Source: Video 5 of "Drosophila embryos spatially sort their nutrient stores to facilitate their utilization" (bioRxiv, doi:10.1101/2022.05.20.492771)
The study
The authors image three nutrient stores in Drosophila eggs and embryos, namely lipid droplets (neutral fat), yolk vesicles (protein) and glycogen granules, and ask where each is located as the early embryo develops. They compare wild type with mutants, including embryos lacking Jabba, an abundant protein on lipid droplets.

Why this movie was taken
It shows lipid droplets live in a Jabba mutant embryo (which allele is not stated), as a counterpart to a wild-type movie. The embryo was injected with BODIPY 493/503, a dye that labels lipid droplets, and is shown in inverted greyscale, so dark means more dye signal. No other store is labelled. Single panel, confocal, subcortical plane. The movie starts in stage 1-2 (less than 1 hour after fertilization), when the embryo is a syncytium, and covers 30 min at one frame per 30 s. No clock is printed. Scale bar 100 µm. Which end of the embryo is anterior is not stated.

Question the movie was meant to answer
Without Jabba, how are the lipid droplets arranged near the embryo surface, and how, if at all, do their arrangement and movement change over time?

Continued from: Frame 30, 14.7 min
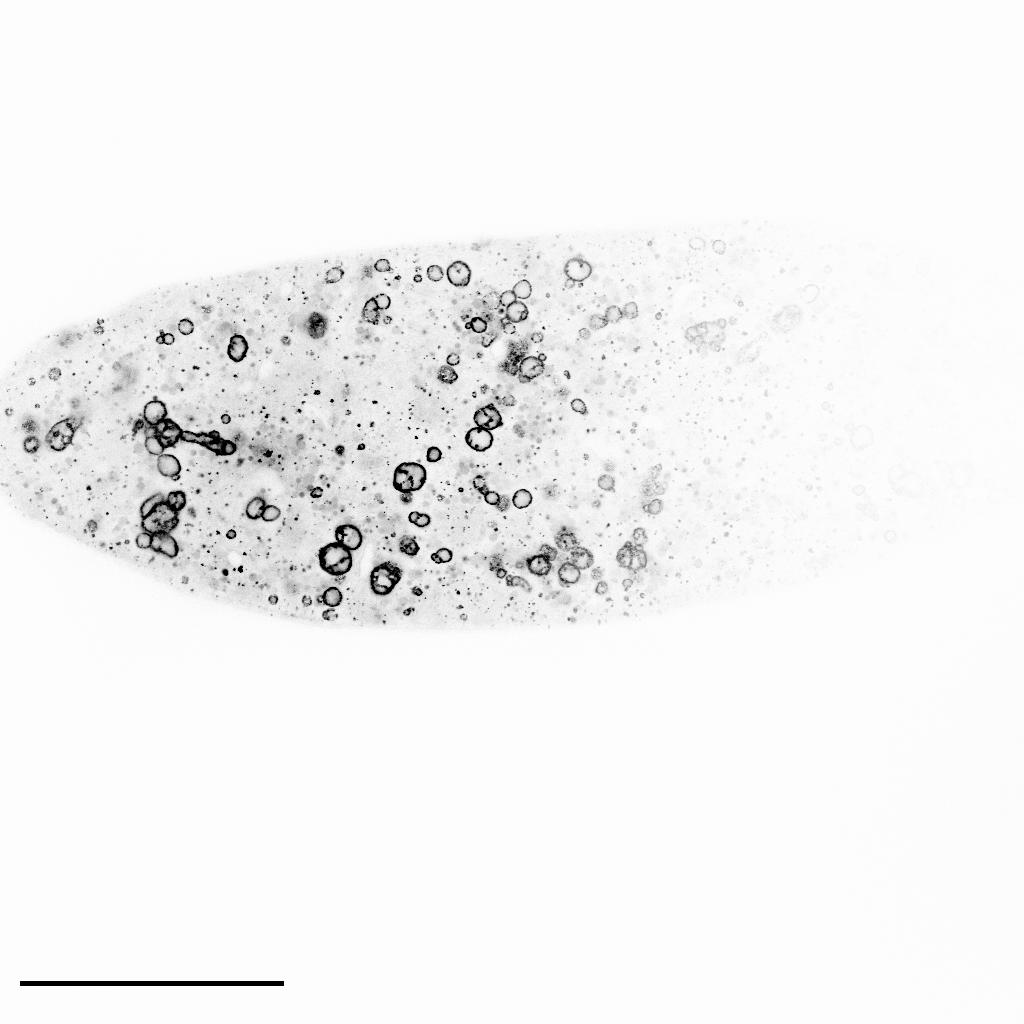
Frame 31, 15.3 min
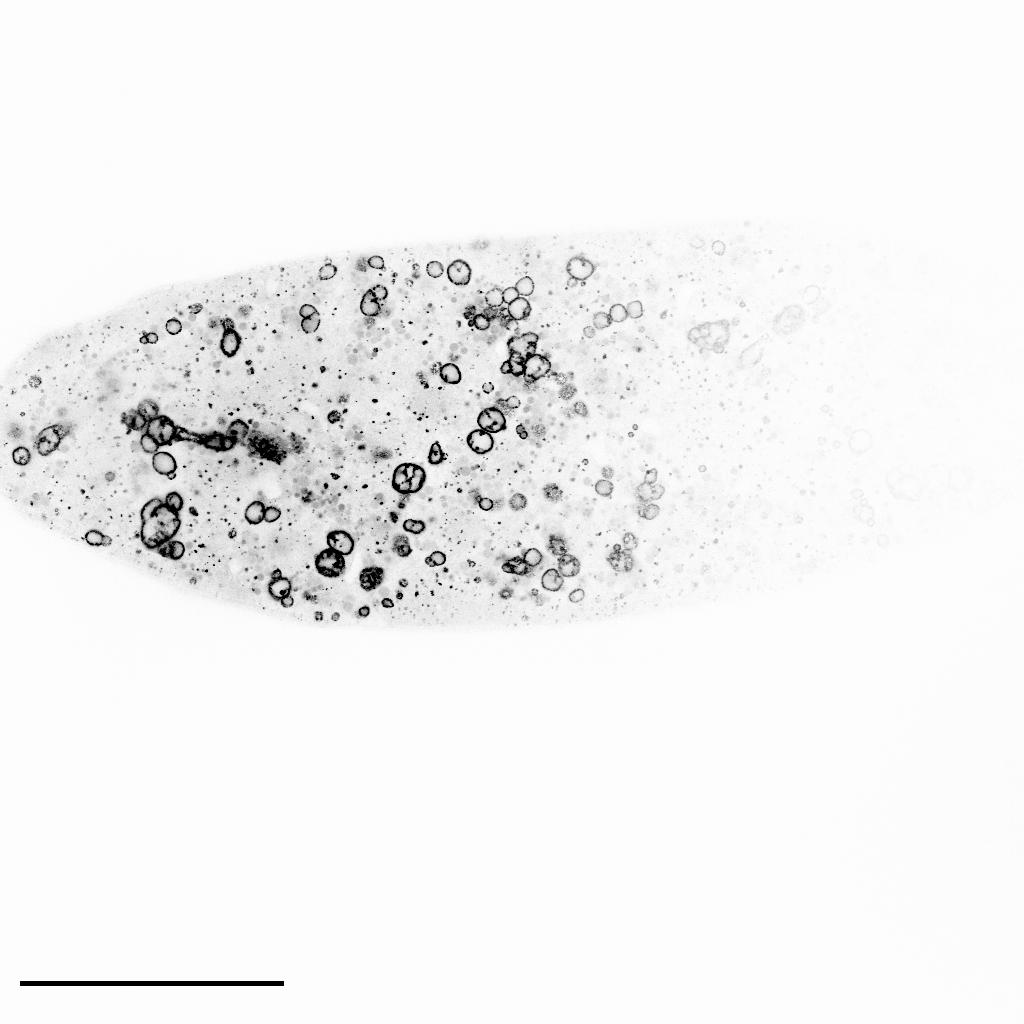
The poleward surface flow now reaches far along one flank, and is still fed from below near the pole. In about 30 s, droplet-rimmed bodies near the visible pole move roughly 4–6 µm toward it and those on the flanks behind them about 2–5 µm. The fastest bodies are now on the dark flank toward mid-embryo, where a group of rings moves about 5–10 µm in the same direction. On the opposite flank at that distance, bodies barely move or drift 1–2 µm the other way, so there the cytoplasm is still parting.

Upwelling persists where deep material surfaced before. Beside the midline chain, a blur sharpens into a dark, granular patch and a new ring appears. I would expect the patch to show hollow cores if it is the cap of another rising aggregate. Elsewhere, mottled bodies on the flank opposite the dark one resolve into a two-lobed ring and a partitioned cluster, while on the dark flank a ring becomes a mottled cap and the lower member of the linked pair turns mottled. Vertical motion therefore probably differs across the embryo.

The chain and pair stay attached despite this flow, and small droplets remain scattered.

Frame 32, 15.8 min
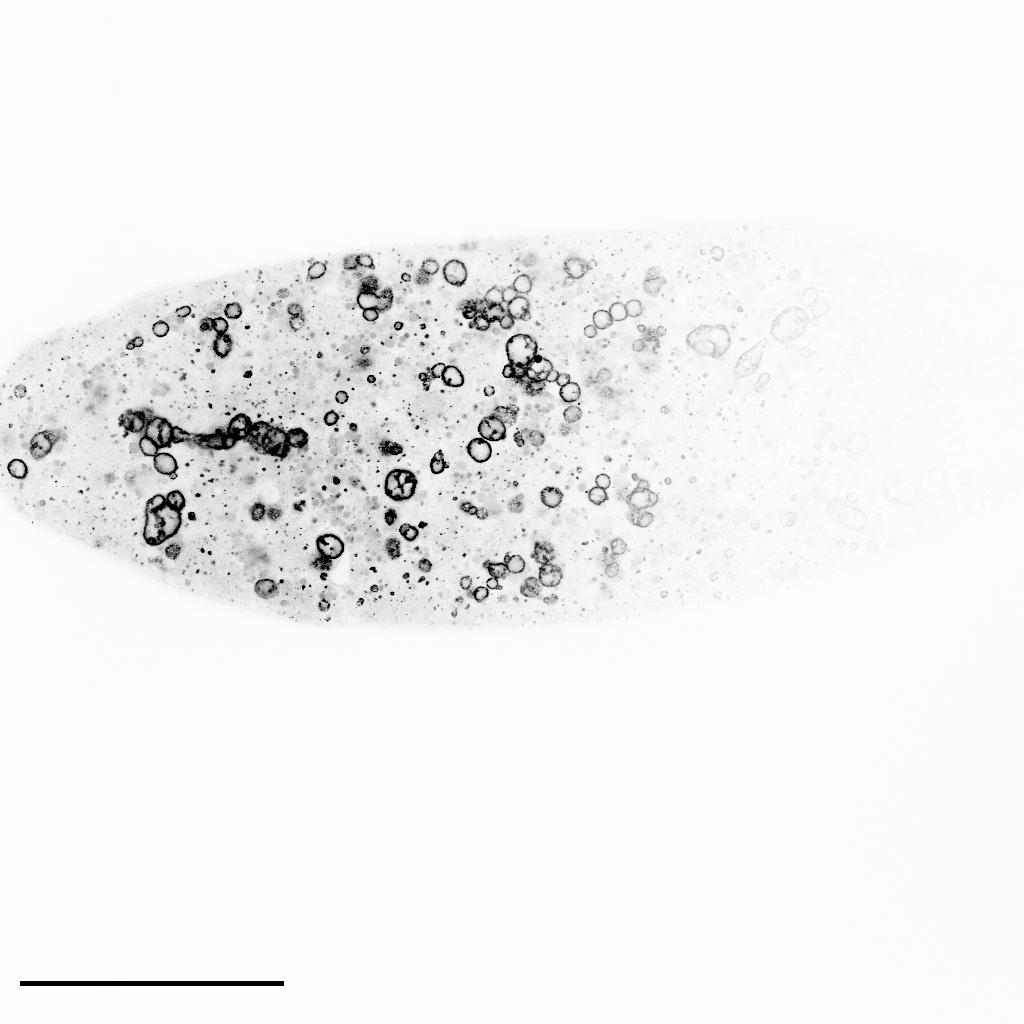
The poleward surface flow is now strongest toward mid-embryo on the dark flank, while deep material keeps rising at the midline. The granular patch beside the midline chain now shows partitions and pale cores, with another small body at its end, so the expectation that it was the cap of a rising aggregate holds. The chain itself barely moves, but nearer the pole droplet-rimmed bodies on both flanks still travel about 3–5 µm toward the visible pole in 30 s, and the ring group farther along the dark flank covers about 6–9 µm. Farther along the opposite flank, most shift 2–3 µm or less, some sideways.

Vertical motion now differs clearly between flanks. On the dark flank, the lower member of the linked pair shrinks to a faint mottled cap, a nearby mottled body disappears and several rings turn mottled, together suggesting local sinking. On the opposite flank, well back from the pole, a lobed cluster opens into a large ring and a string of small rings appears beside it, probably rising into focus, although other bodies there turn mottled. This fits circulating cytoplasm carrying intact aggregates. Small droplets remain scattered.

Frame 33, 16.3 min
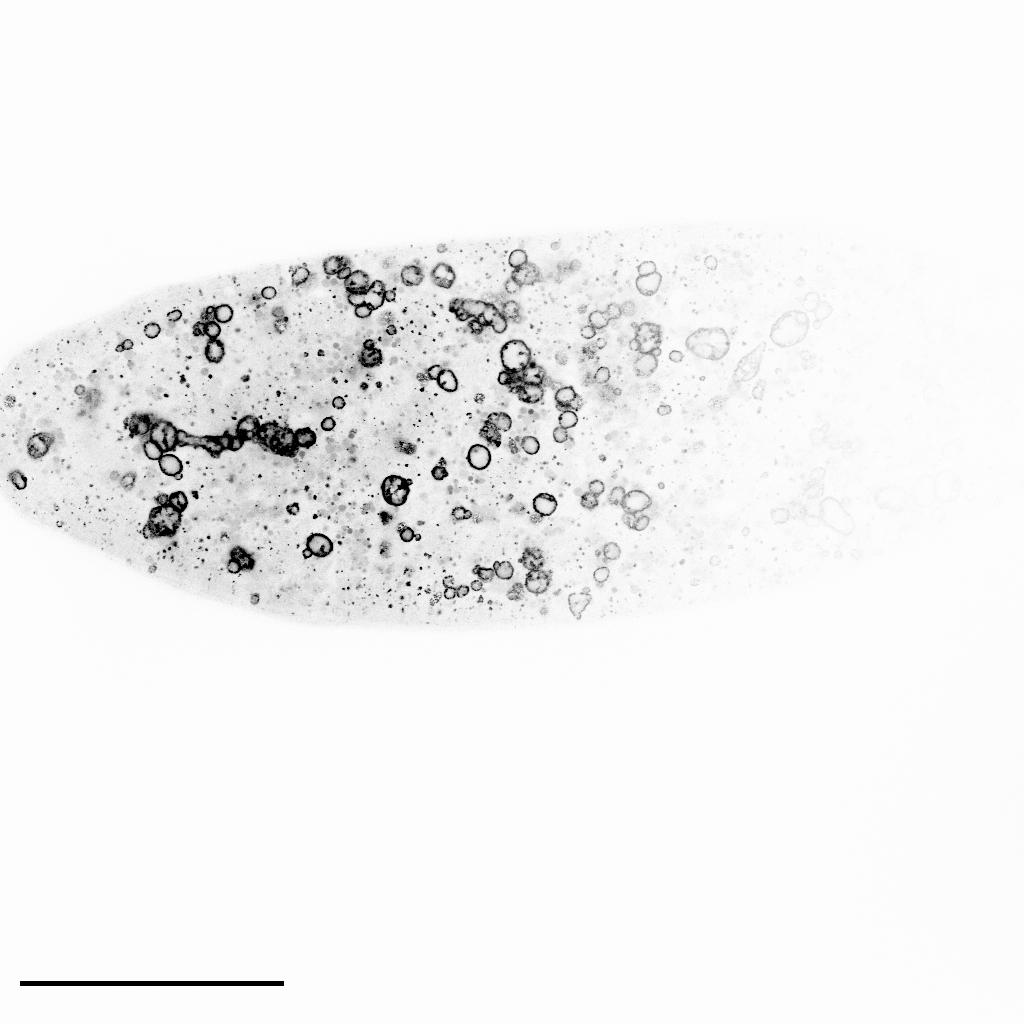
The shared cytoplasm is beginning to slide in opposite directions side by side. Along the flanks, many droplet-rimmed bodies still move about 3–6 µm toward the visible pole in 30 s, whereas the midline chain shifts about 2–3 µm away from it, still in one piece. Bodies closest to the pole no longer advance clearly. Because the embryo is convex, this flat plane probably lies nearer the cortex at the flanks and deeper at the midline, so the chain may sample an inner counterflow, the return that I said earlier one plane could not show. Chain tilt could account for some of its shift.

Vertical exchange continues on both flanks. On the dark flank, the large lobed ring near the pole becomes mottled and a ring close to the edge shrinks to a small cap, but a nearby blur sharpens into a dark cluster, so sinking is not uniform there. On the opposite flank, blurred bodies resolve into adjoining rings, and a lobed cluster gains a continuous outline, which may reflect its orientation rather than fusion. Small droplets remain scattered.

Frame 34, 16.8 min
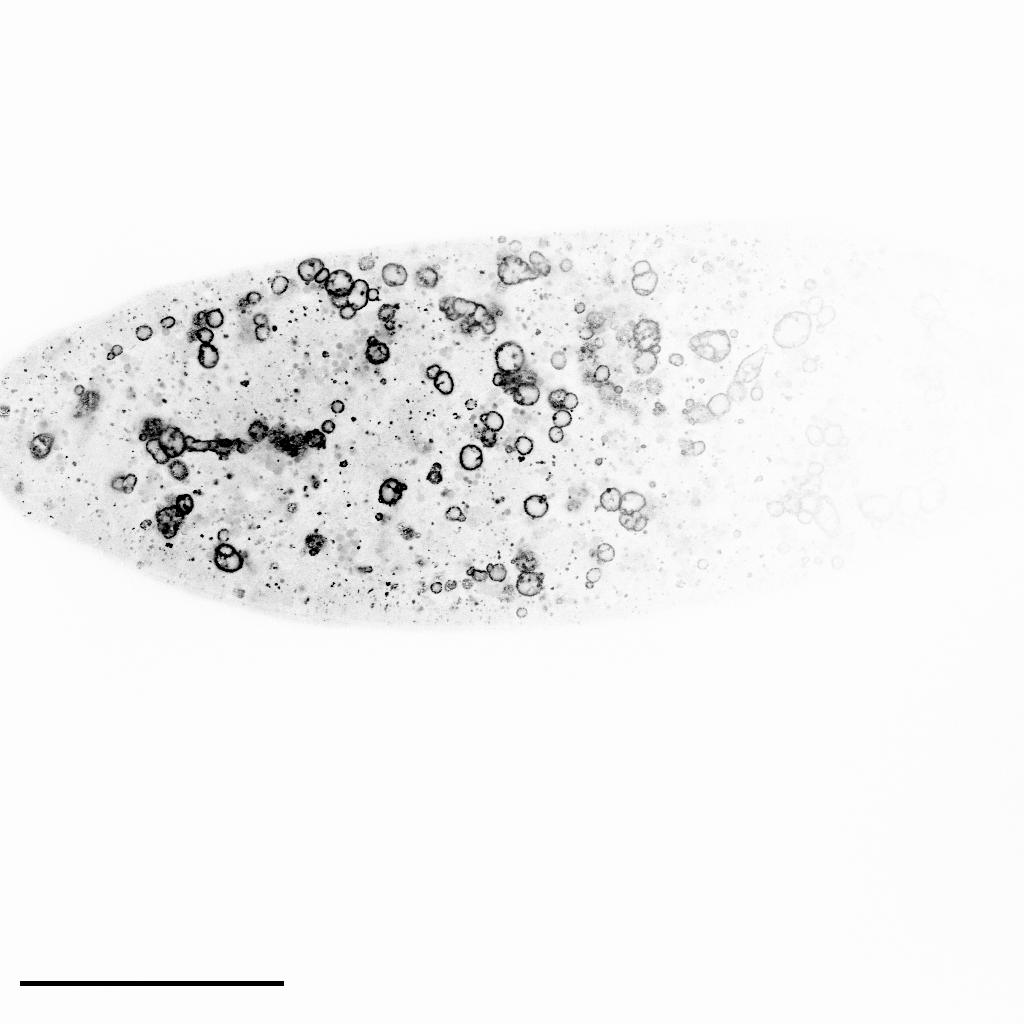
The counterflow is strengthening. On the flank opposite the darkest bodies, many droplet-rimmed bodies move about 6–9 µm toward the visible pole in 30 s, faster than before, while the dark flank mostly manages 2–5 µm. The midline chain moves 3–4 µm the other way, and separate bodies beside it, including the lobed one, shift 2–3 µm with it. Tilt of the chain alone cannot explain that, so an inner return stream is now more likely. Near the pole, where the outer flow should turn inward, one small body fades, perhaps sinking.

The chain's far end closes on two nearly stationary small rings and seems to meet one, showing how opposing flows could bring aggregates together; sticking remains untested. Its middle blurs, probably by leaving focus.

On the dark flank, the cluster that had sharpened opens into a large partitioned ring as another ring becomes mottled, while several mottled bodies opposite become clear rings. Vertical exchange thus continues with coats intact. Small droplets remain scattered.

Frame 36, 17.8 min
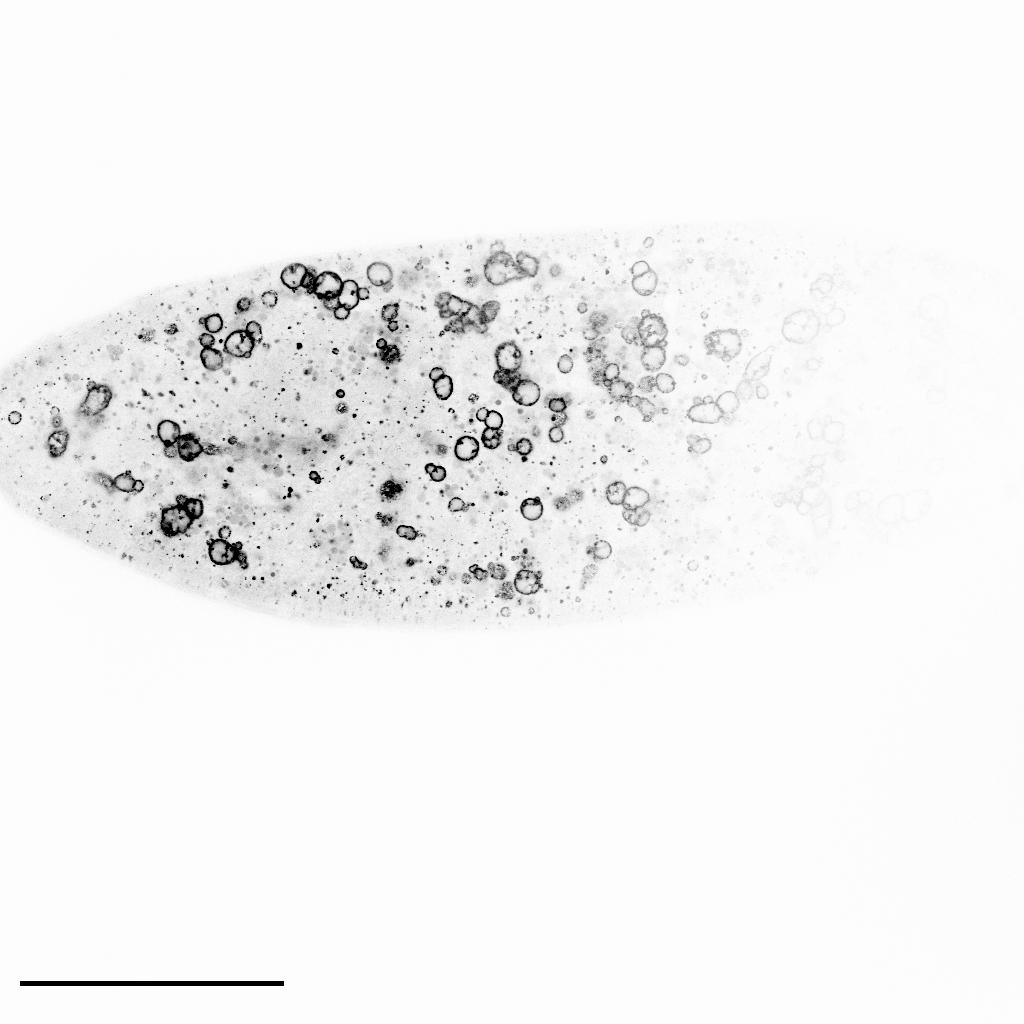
The poleward flow along the flanks has nearly stopped, while cytoplasm near the pole's midline still moves inward. On the flank with the row of large joined rings, droplet-rimmed bodies move up to about 6 µm toward the pole by 17.3 min, then less than 1 µm. The body nearest the pole instead goes about 3–4 µm away from it in each 30 s, and the near-pole cluster of the midline chain follows, slowing. Either the inner return stream outlasts the outer one, or the next phase away from the pole is starting.

Midline upwelling has given way to local sinking. Most of the long chain blurs and then nearly fades, leaving a faint streak along the same line, which favours descent over breakup. Its apparent contact with a small ring therefore stays unresolved. Beside the flank row, a mottled patch opens into a large ring, cap first, so material still rises there. Coats persist, and small droplets remain scattered.

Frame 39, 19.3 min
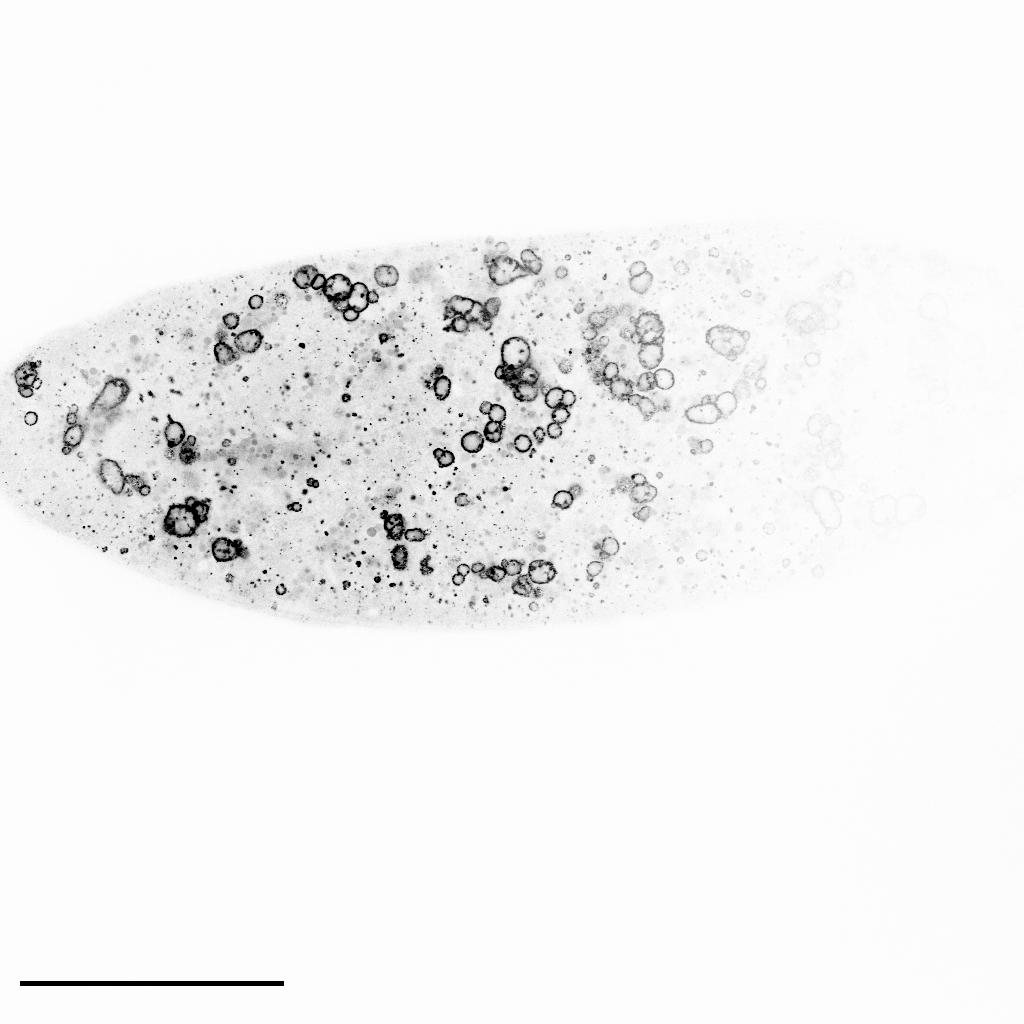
A second phase of flow away from the visible pole is probably starting. Bodies nearest the pole keep moving inward, 5–6 µm over 1.5 min, and the flank with the row of large joined rings now follows: the row creeps about 1 µm in each of the first two 30 s intervals, then about 2 µm in the last. The opposite flank shifts only 1–2 µm near the pole, but farther along it, toward mid-embryo, bodies speed up to about 3 µm per 30 s and total about 6 µm, so the turn away from the pole is strongest there. Of the two readings in the last note, the next phase is now favoured over a lingering inner return stream.

Meanwhile aggregates still move vertically. Mid-embryo, dim bodies resolve into a curved string of small rings, and dark mottled caps emerge and sharpen on the flank opposite the row. A mottled cluster also appears at the pole, rising or arriving from the cropped tip. An isolated ring turns mottled and vanishes, and the long midline chain remains a faint streak, so it has not returned to focus. The joined row stays linked, and small droplets remain scattered.

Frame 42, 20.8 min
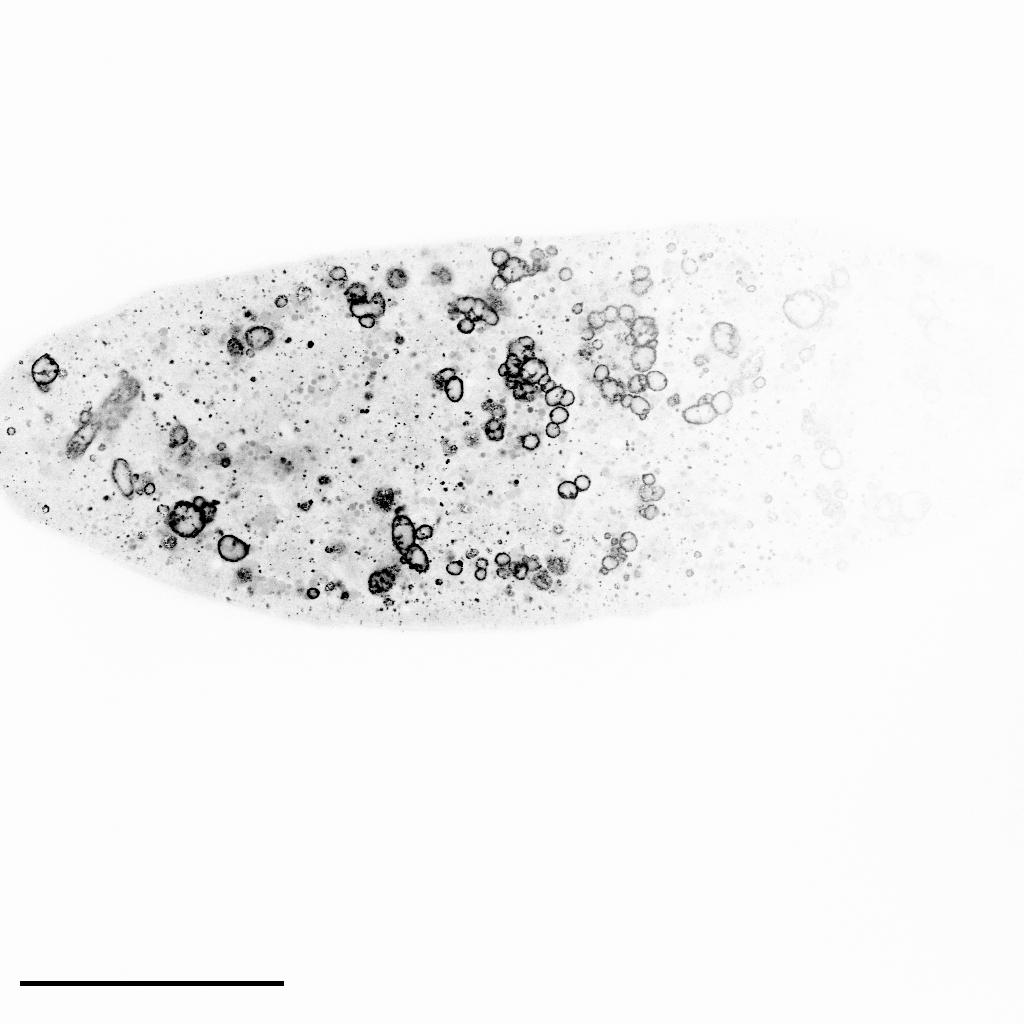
The second flow away from the visible pole is confirmed, though still slower than the first at its peak. Droplet-rimmed bodies at the pole move about 7 µm inward in 1.5 min; the joined row follows at 2–3 µm per 30 s, then about 1 µm, while a small ring poleward of it covers 9–10 µm. The opposite flank moves only 2–4 µm near the pole but about 7–9 µm toward mid-embryo, and small bodies at its very edge go farther, so the outermost cytoplasm again leads. Inward flow that returns after a reversal fits a repeating cortical contraction, probably paced by the nuclear cycle, better than a single burst, though neither is labelled.

Vertical exchange is still patchy. Opposite the row, the mottled caps seen last time open into elongated, touching rings while new caps sharpen around them, so material is rising there. Mid-embryo, a large ring and several small ones turn mottled or fade, probably sinking, while a nearby loop of small rings comes into clearer focus. A chain near the pole is now a continuous mottled streak, its droplet coat apparently grazed. No coat visibly disperses, and small droplets remain scattered.

